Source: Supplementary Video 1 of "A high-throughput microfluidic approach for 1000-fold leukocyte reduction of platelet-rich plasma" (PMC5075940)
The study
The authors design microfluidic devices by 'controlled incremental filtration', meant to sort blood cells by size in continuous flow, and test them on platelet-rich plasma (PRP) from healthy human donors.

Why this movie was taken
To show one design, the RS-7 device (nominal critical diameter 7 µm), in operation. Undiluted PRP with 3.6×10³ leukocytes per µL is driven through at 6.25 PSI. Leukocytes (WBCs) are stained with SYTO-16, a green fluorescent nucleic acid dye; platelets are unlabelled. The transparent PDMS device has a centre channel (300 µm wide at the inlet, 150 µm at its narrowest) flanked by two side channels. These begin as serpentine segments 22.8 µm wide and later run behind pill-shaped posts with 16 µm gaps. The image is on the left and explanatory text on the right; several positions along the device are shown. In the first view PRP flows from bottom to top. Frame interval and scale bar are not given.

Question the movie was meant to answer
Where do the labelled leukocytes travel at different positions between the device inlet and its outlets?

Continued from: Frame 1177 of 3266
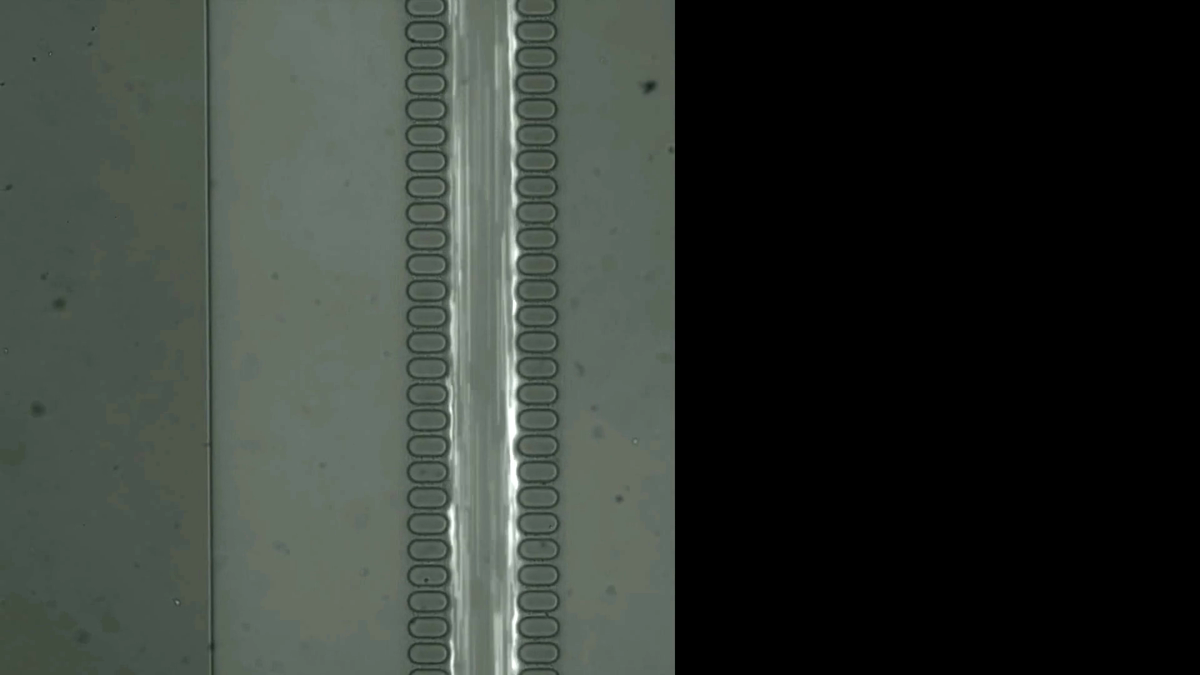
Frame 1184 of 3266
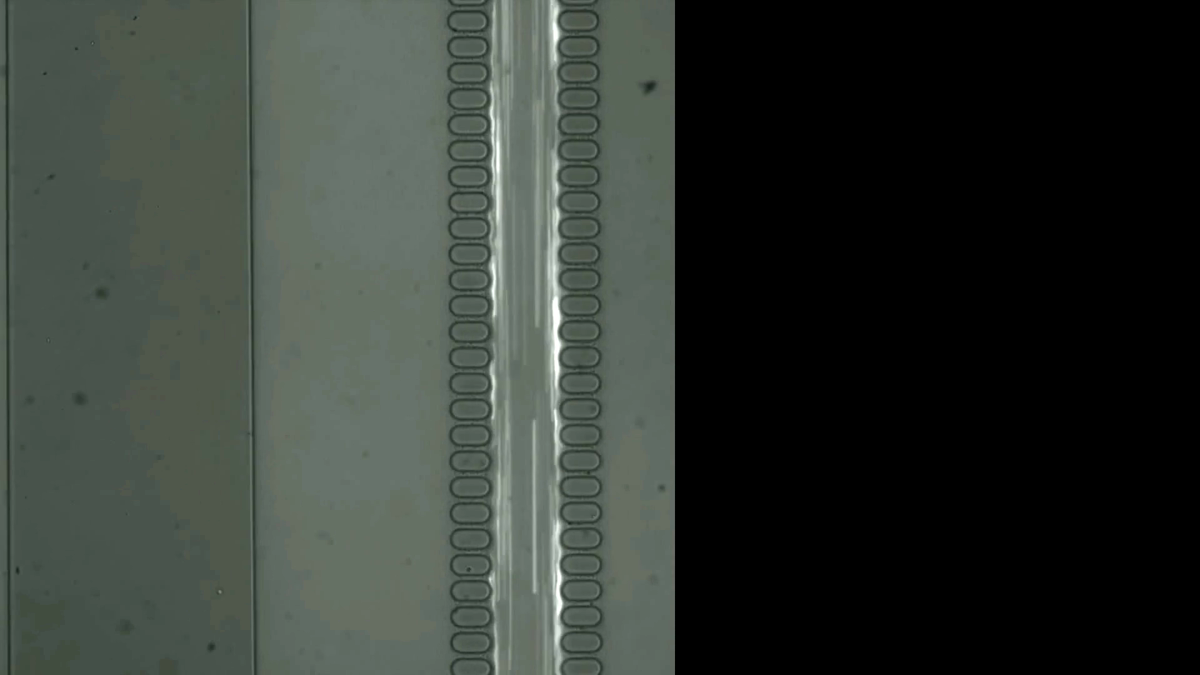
Leukocytes continue along the final leg inside the centre channel, and how they are sorted does not visibly change; the view only slides farther sideways. The SYTO-16 streaks are redistributed: the brightest stretch along the stronger post row gives way to separate bright stretches elsewhere on that row. This again fits different cells passing, rather than cells stuck to the posts.

One mid-channel streak now shows both ends and spans about six to seven posts, roughly 350 µm. If it is one cell, that is about the distance the cell travelled during a single exposure. A cell could therefore pass several gaps within one image, which explains why no individual dip toward a gap can be followed, and why the streak pattern is fully replaced within a few frames. Without a stated exposure time, this distance cannot be turned into a speed.

The side channel that is fully in view carries no streak out to its outer wall, still consistent with retention. Platelets remain unresolved.

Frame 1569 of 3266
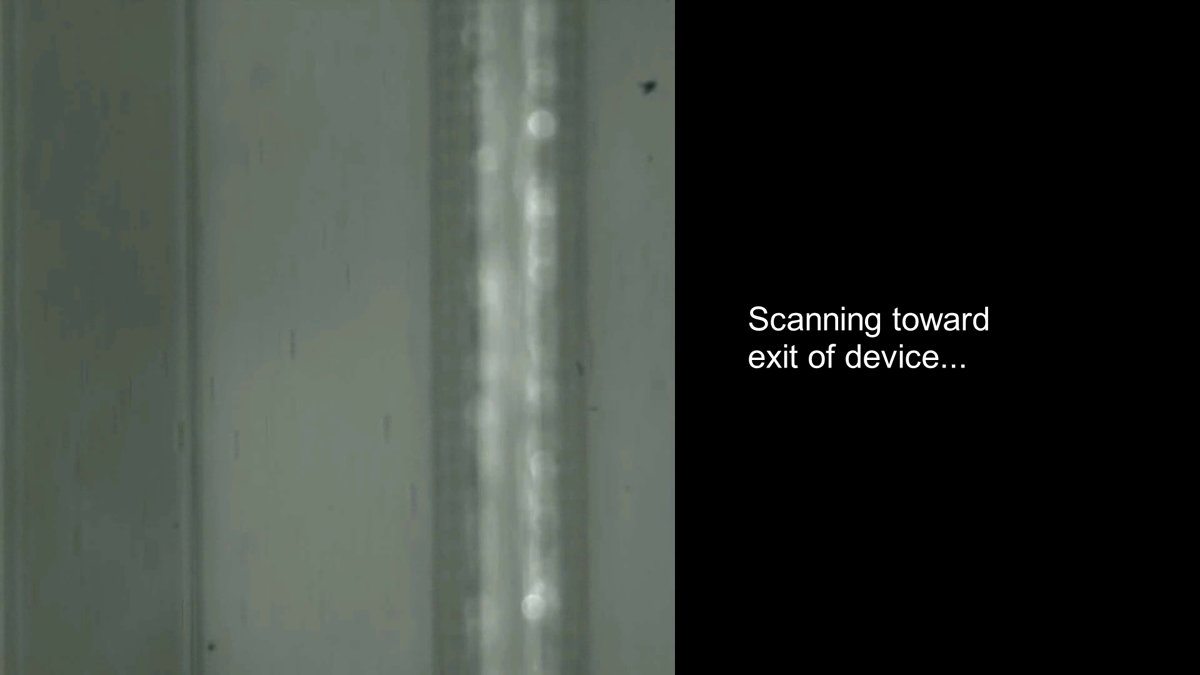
Leukocytes beside the posts are now resolved as separate moving cells, because the view is scanning downstream along with them. The posts smear into a plain band while the SYTO-16 signal along both rows shortens into compact spots. Cells stuck to the posts would have smeared with them, so this is the best evidence yet that the bright borders are cells in transit.

Mid-channel leukocytes still drew lengthwise streaks while those at the edge looked nearly round, so the two groups probably travel at different speeds. Slower flow beside the posts, expected from wall drag, fits this. Slow cells also give more light per point, so the bright borders overstate how many cells collect there, although the many separate spots confirm real crowding.

By the current frame focus is lost, so the round discs show single cells but not their size. The visible side channel contains no labelled cells, only dark dashes, probably fixed specks smeared by the scan; faint escapees would now be harder to detect.

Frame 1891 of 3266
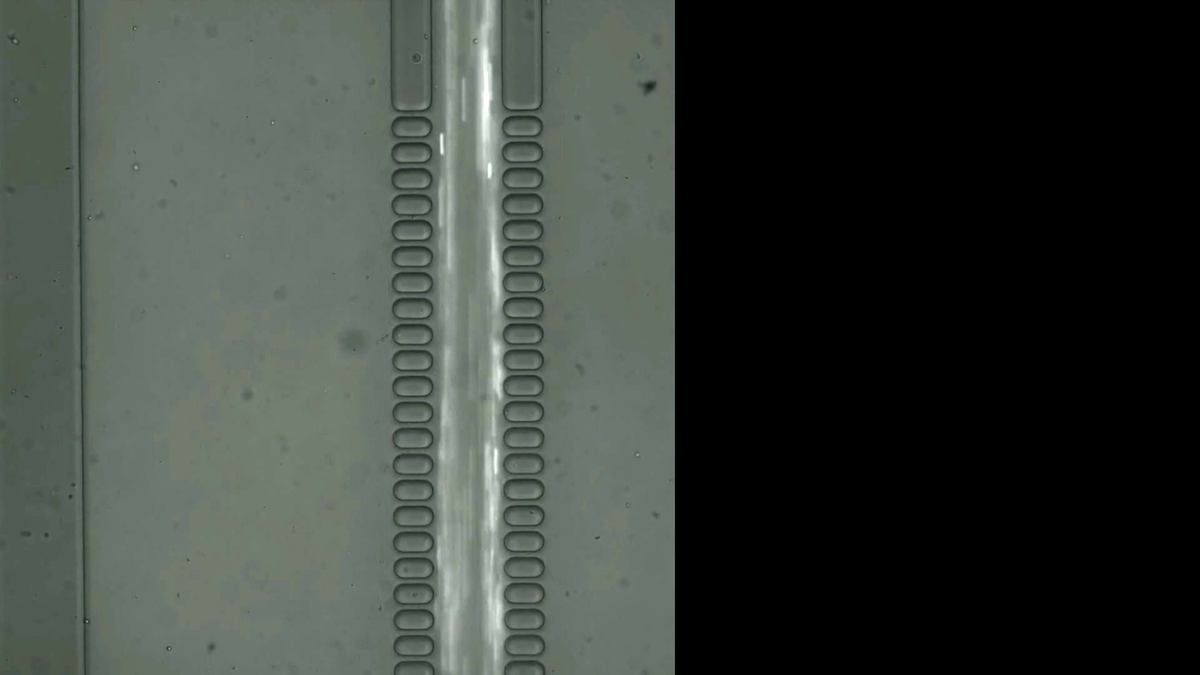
Leukocytes have now been carried to the end of the sorting section still inside the centre channel. Beyond the last posts, solid walls close off the side channels, so cells still in the centre here can no longer be drawn out.

On the way, refocusing during the scan resolved dense rows of separate SYTO-16 cells along both post rows, with fewer mid-channel. Once the view stopped and the posts sharpened, these spots became streaks again, confirming that edge cells are moving and crowding is real.

Over the last dozen or so posts, the brighter edge lane leaves its row and bends inward by about 20 µm, while the other lane hardly changes course, and a thin layer beside the walls stays unlabelled. Withdrawal alone would push cells outward, so some plasma may be re-entering through the last gaps on that side, perhaps because of resistance at the outlets; this is a guess.

The side channel, now more than four times the centre's width, shows only fixed specks. Faint escapees and platelets remain unresolved.

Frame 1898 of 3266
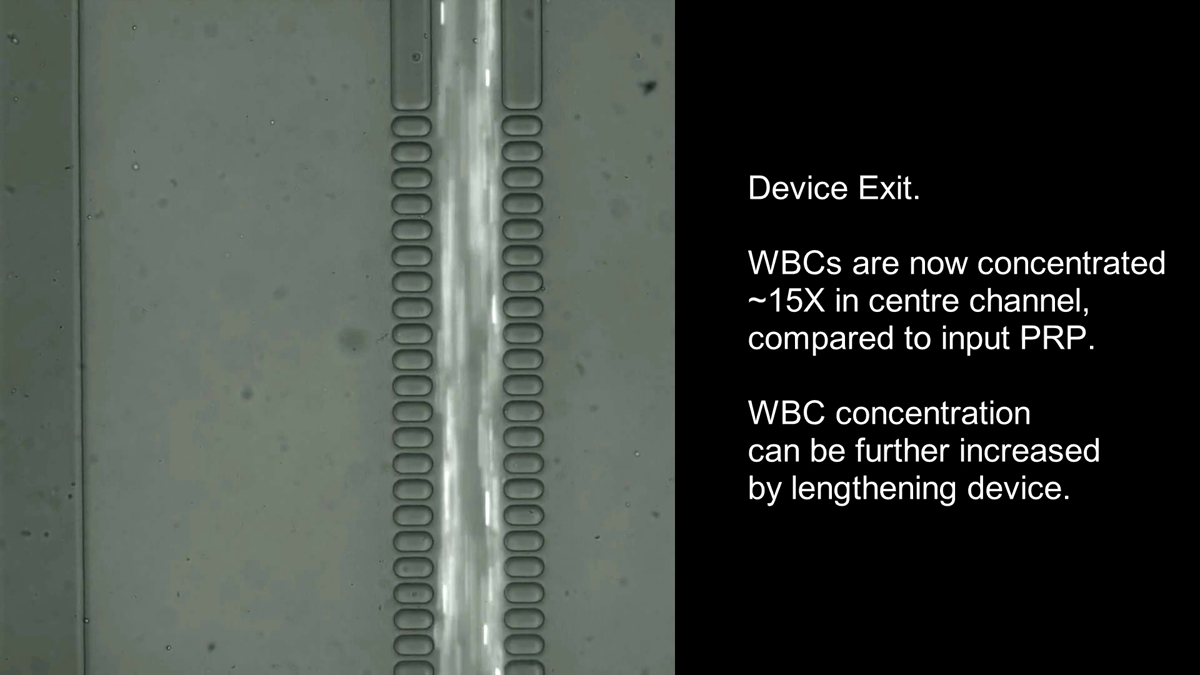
Leukocytes keep leaving the last posts inside the centre channel, and sorting does not visibly change. The caption now gives a number, about 15-fold concentration. From an input of 3.6×10³ per µL, that means roughly 5×10⁴ per µL. If nearly all cells are retained, only about one-fifteenth of the plasma still surrounds them. The geometry makes this plausible: the centre is about a tenth of the combined channel width, and wider channels usually flow faster. The movie itself cannot verify the figure.

A broad group of SYTO-16 streaks now fills mid-channel near the exit, where the previous frame was dim, so cells arrive unevenly and edge collection is incomplete. Some streaks also lie inset from the posts well upstream, which weakens my guess that plasma re-enters through the last gaps.

A longer device would add withdrawals, as the caption says, although crowded cells would probably start pushing one another into the withdrawn layer. The visible side channel still shows no streaks.

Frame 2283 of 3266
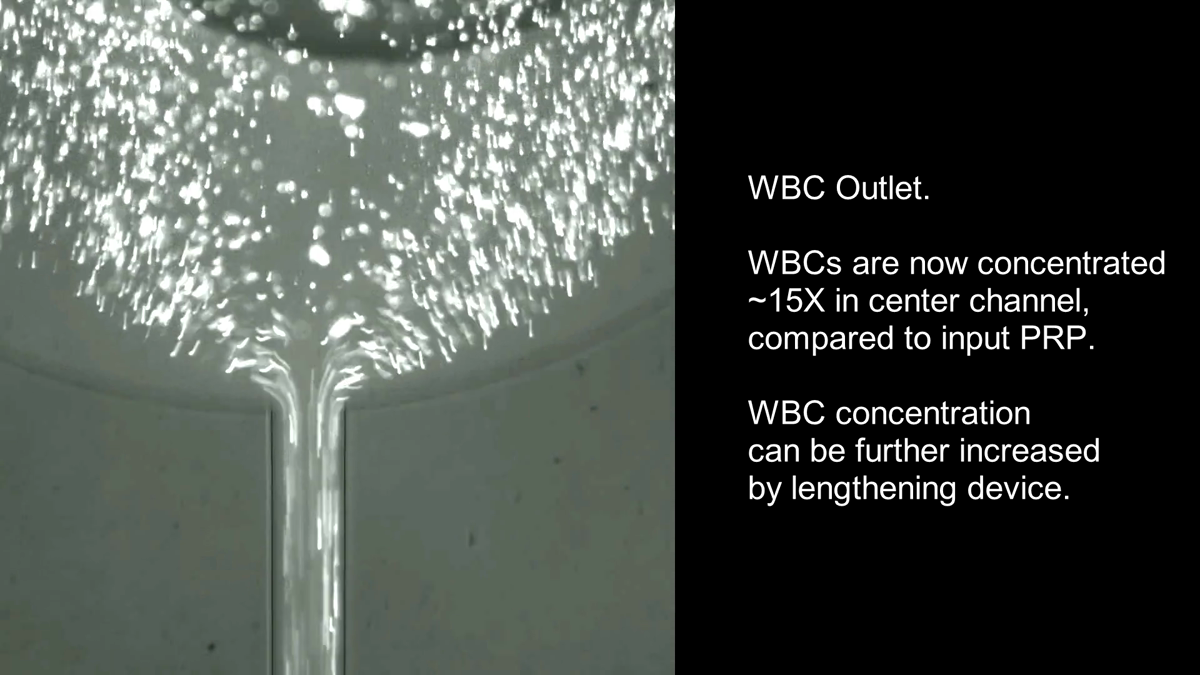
Leukocytes have reached their own outlet, and as the channel opens into a wide chamber they slow abruptly and fan out. The long SYTO-16 streaks shorten into dense, mostly separate cells, because the same flow now passes through a much larger cross-section. This is the movie's most direct view of how many labelled cells stayed in the centre stream, although without a matching input view the 15-fold figure remains untested.

Retention is not perfect. While the view still held at the device exit, one short labelled dash travelled straight down the side channel with the flow, at a steady pace over more than 20 frames, and a second appeared in a different lane. These are probably escaped leukocytes, since platelets carry no stain, but they are single cells beside a crowded centre stream.

The two edge lanes persist along the walled exit channel after the posts end, as expected in laminar flow with little mixing. At the mouth they part and feed two crowded sectors, with a sparser wedge between them. That pattern supports real edge enrichment, though fast midline cells could be too faint to see. The hooked streaks at the mouth partly reflect the moving scan.

The blurred round spots in the wedge are probably cells at other depths, and the larger bright bodies may be overlapping cells or clumps. The platelet outlets have not yet been shown.

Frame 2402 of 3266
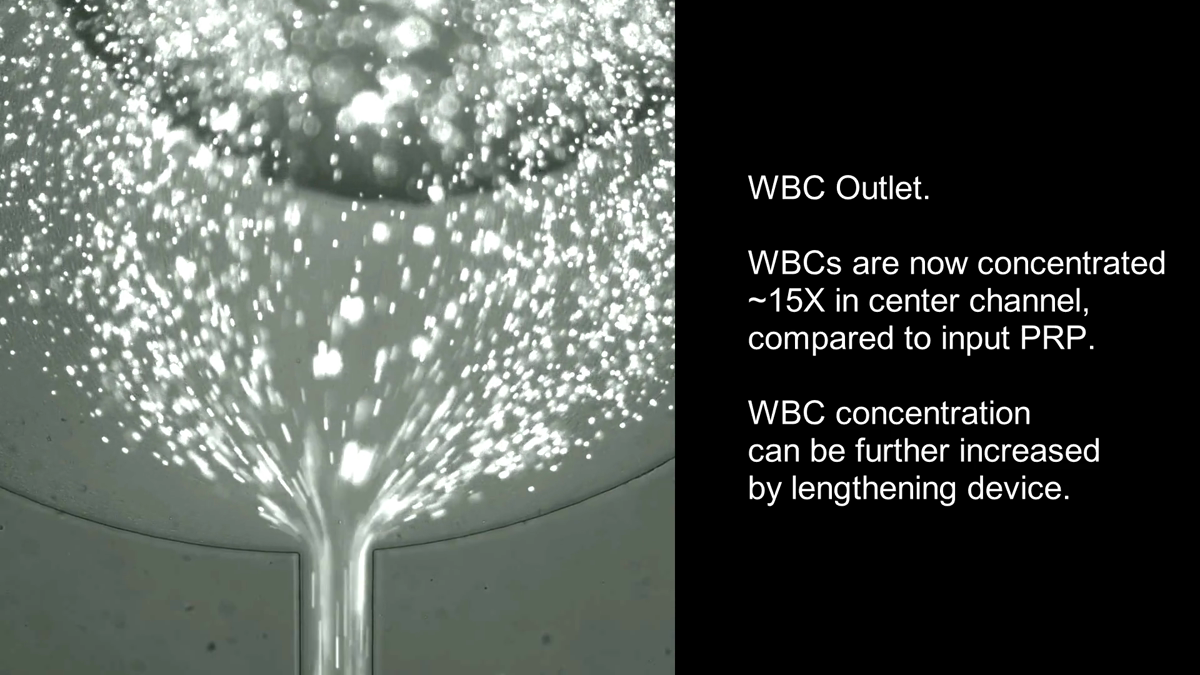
Leukocytes are emptying steadily from the centre channel into their outlet chamber, decelerating as the flow spreads out. With the view now still, their SYTO-16 streaks radiate almost straight from the mouth and shorten to dots farther out. The sparser wedge along the midline persists as cells turn over, holding about half as many cells as the sectors on either side, so two edge-enriched lanes still fit.

Large, bright bodies repeatedly appear at the mouth or within that wedge, where they make up about a tenth of the labelled objects, against roughly a twentieth or less in the crowded sectors, despite the greater chance of overlap there. This makes leukocyte clumps, possibly with attached platelets, more likely than chance overlap. A clump's larger radius would keep its centre farther from the posts, which could explain its midline path, although glare exaggerates its size.

Beyond the dark curved edge, probably the rim of the punched outlet port, many cells blur into discs, as expected if plasma carries them up out of focus. The platelet outlets are still unseen, so the full extent of escape remains untested there.

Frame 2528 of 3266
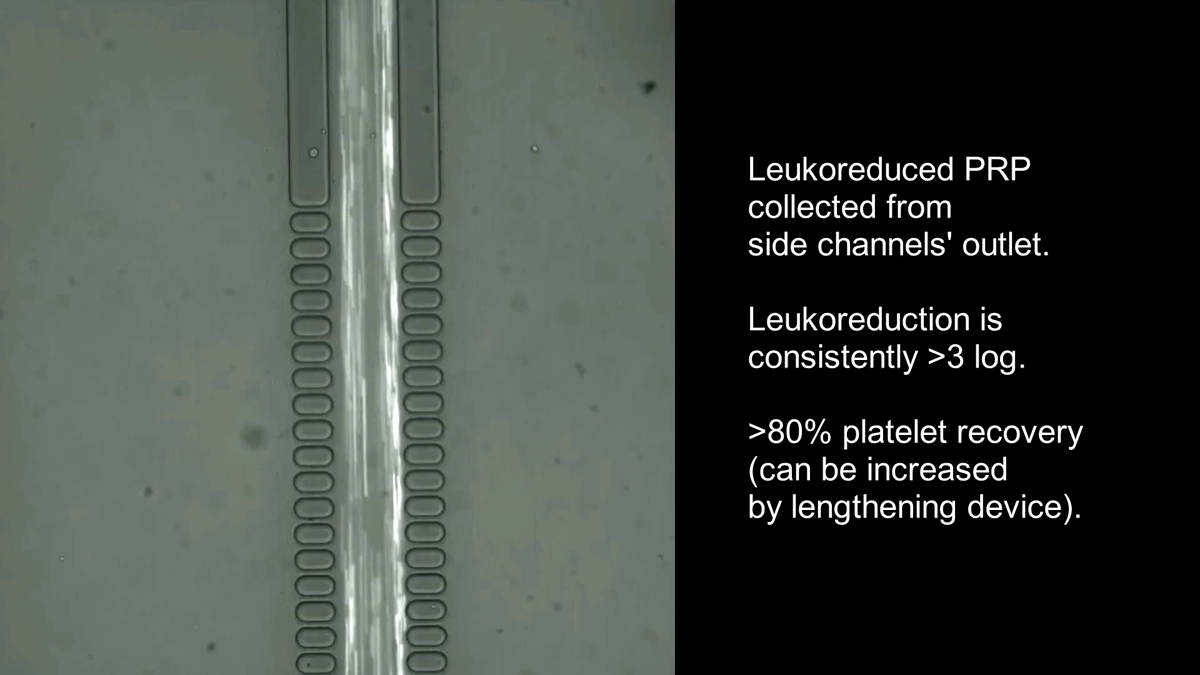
Leukocytes and the leukocyte-poor plasma are now separated by solid walls. As the view returns upstream from the leukocyte outlet, SYTO-16 streaks fill the centre channel, while both wide side channels carry no stream of labelled cells and turn away toward their own outlet, which is still unseen.

One labelled cell is clearly in the wrong channel. It comes up the side channel close to its inner wall, turns at the corner and follows the end wall toward the side outlet, covering about half a millimetre in some 24 frames and speeding up as it leaves the corner. It moves relative to the walls, so it is neither glare nor a trapped particle, and it is as bright as retained cells, so it is almost certainly an escaped leukocyte. A rare escape fits the caption: more than 3-log reduction means fewer than about 4 leukocytes per µL, not zero.

The stated platelet recovery above 80% is plausible if roughly 14/15 of the plasma leaves sideways, since platelets largely follow it. Platelets remain unresolved.

Beside the last posts, the brightest edge lane again bends slightly inward, supporting a local shift away from the wall. Plasma re-entry or wall lift could cause it.

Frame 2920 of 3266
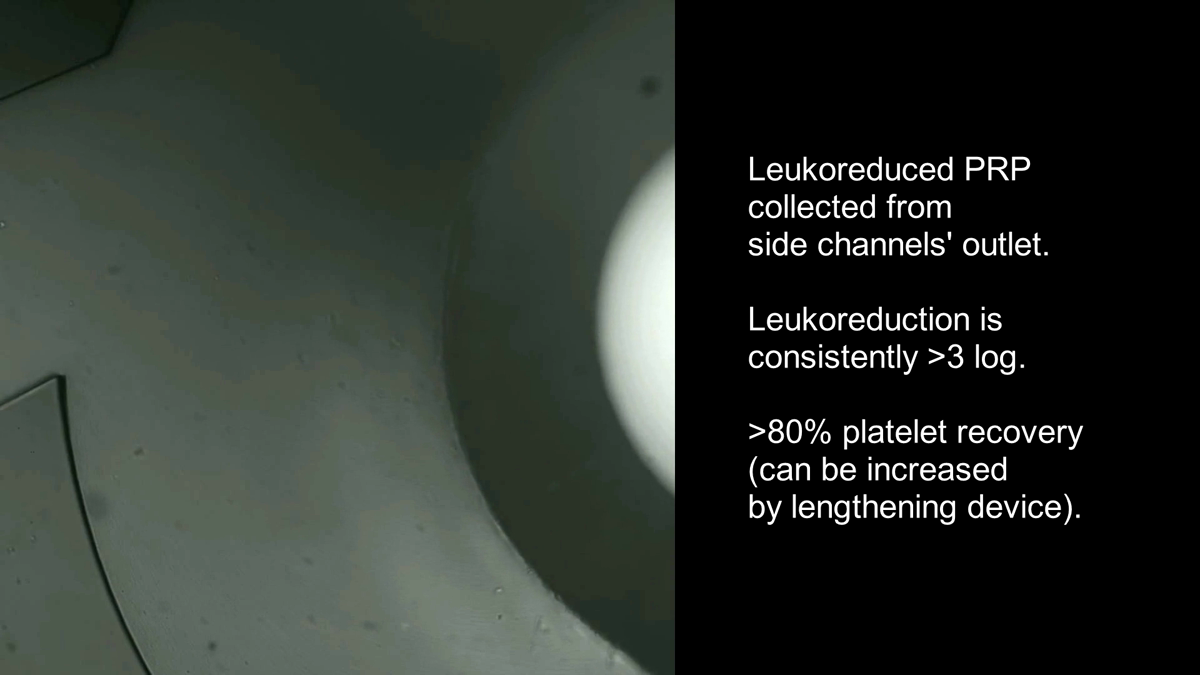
The plasma drawn off along the device now reaches its own outlet, carrying very few leukocytes but not none. The view follows one side channel as it turns away at its end wall, curves round and opens into a wide chamber with a port. In contrast, labelled cells still fill the walled centre channel at the start of the scan, with bright lanes near its walls.

This is a stronger test than the side channels upstream, because flow slows in the chamber and makes any escaped cell brighter and more compact, as it did at the leukocyte outlet. Two labelled bodies cross it one after the other. A short dash runs over the chamber floor, across the port rim and on to the port at a steady pace (frames 2863–2881), and a slower dot then curves through another part of the chamber (2887–2917). Both move while nearby specks stay put, so they are carried by the flow and are probably escaped leukocytes, perhaps small lymphocytes near the cutoff; weakly stained platelet clumps are the alternative.

The bright crescent is probably light through the port, and its glare could hide fainter cells. A cell or two crossing at a time still fits the stated >3-log reduction, without proving it. Platelets presumably travel here, but are not resolved.

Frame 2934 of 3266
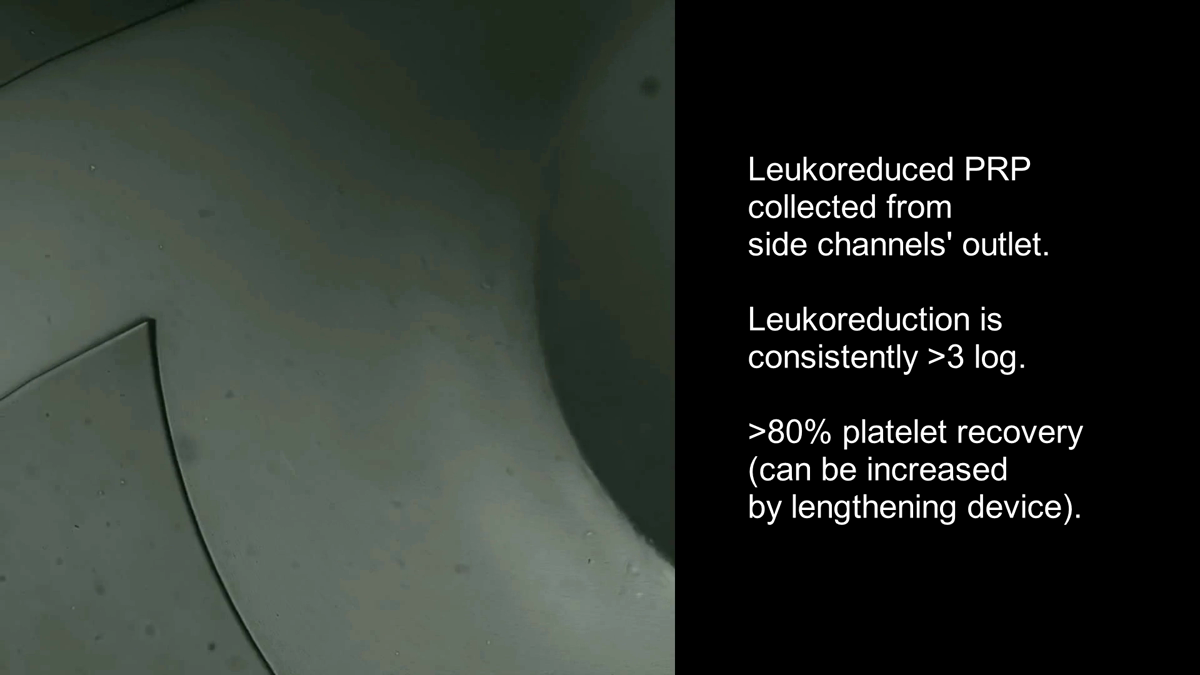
The platelet-rich outflow shows no new labelled cell in its collection chamber, and the system does not visibly change; the view only slides back from the port. That shift takes the port's glare out of view, and the chamber floor beside the rim is now easier to inspect. The slow dot followed just before is no longer distinguishable, and the scan blurred part of this short interval, so the absence says little beyond confirming that escaped cells are too few to form a stream.

The small specks in the chamber keep their positions relative to its walls, so they are fixed to the device, probably debris or perhaps a few adhered platelets. They are not the platelet stream, which remains unresolved.

In a related device of this design, platelets divided between the outlets according to flow alone (PMC9376077). A 15-fold reduction in centre volume would then send about 93% of them here. The stated recovery of over 80% fits that, while leaving room for large or clumped platelets to stay with the leukocytes, which is a guess.

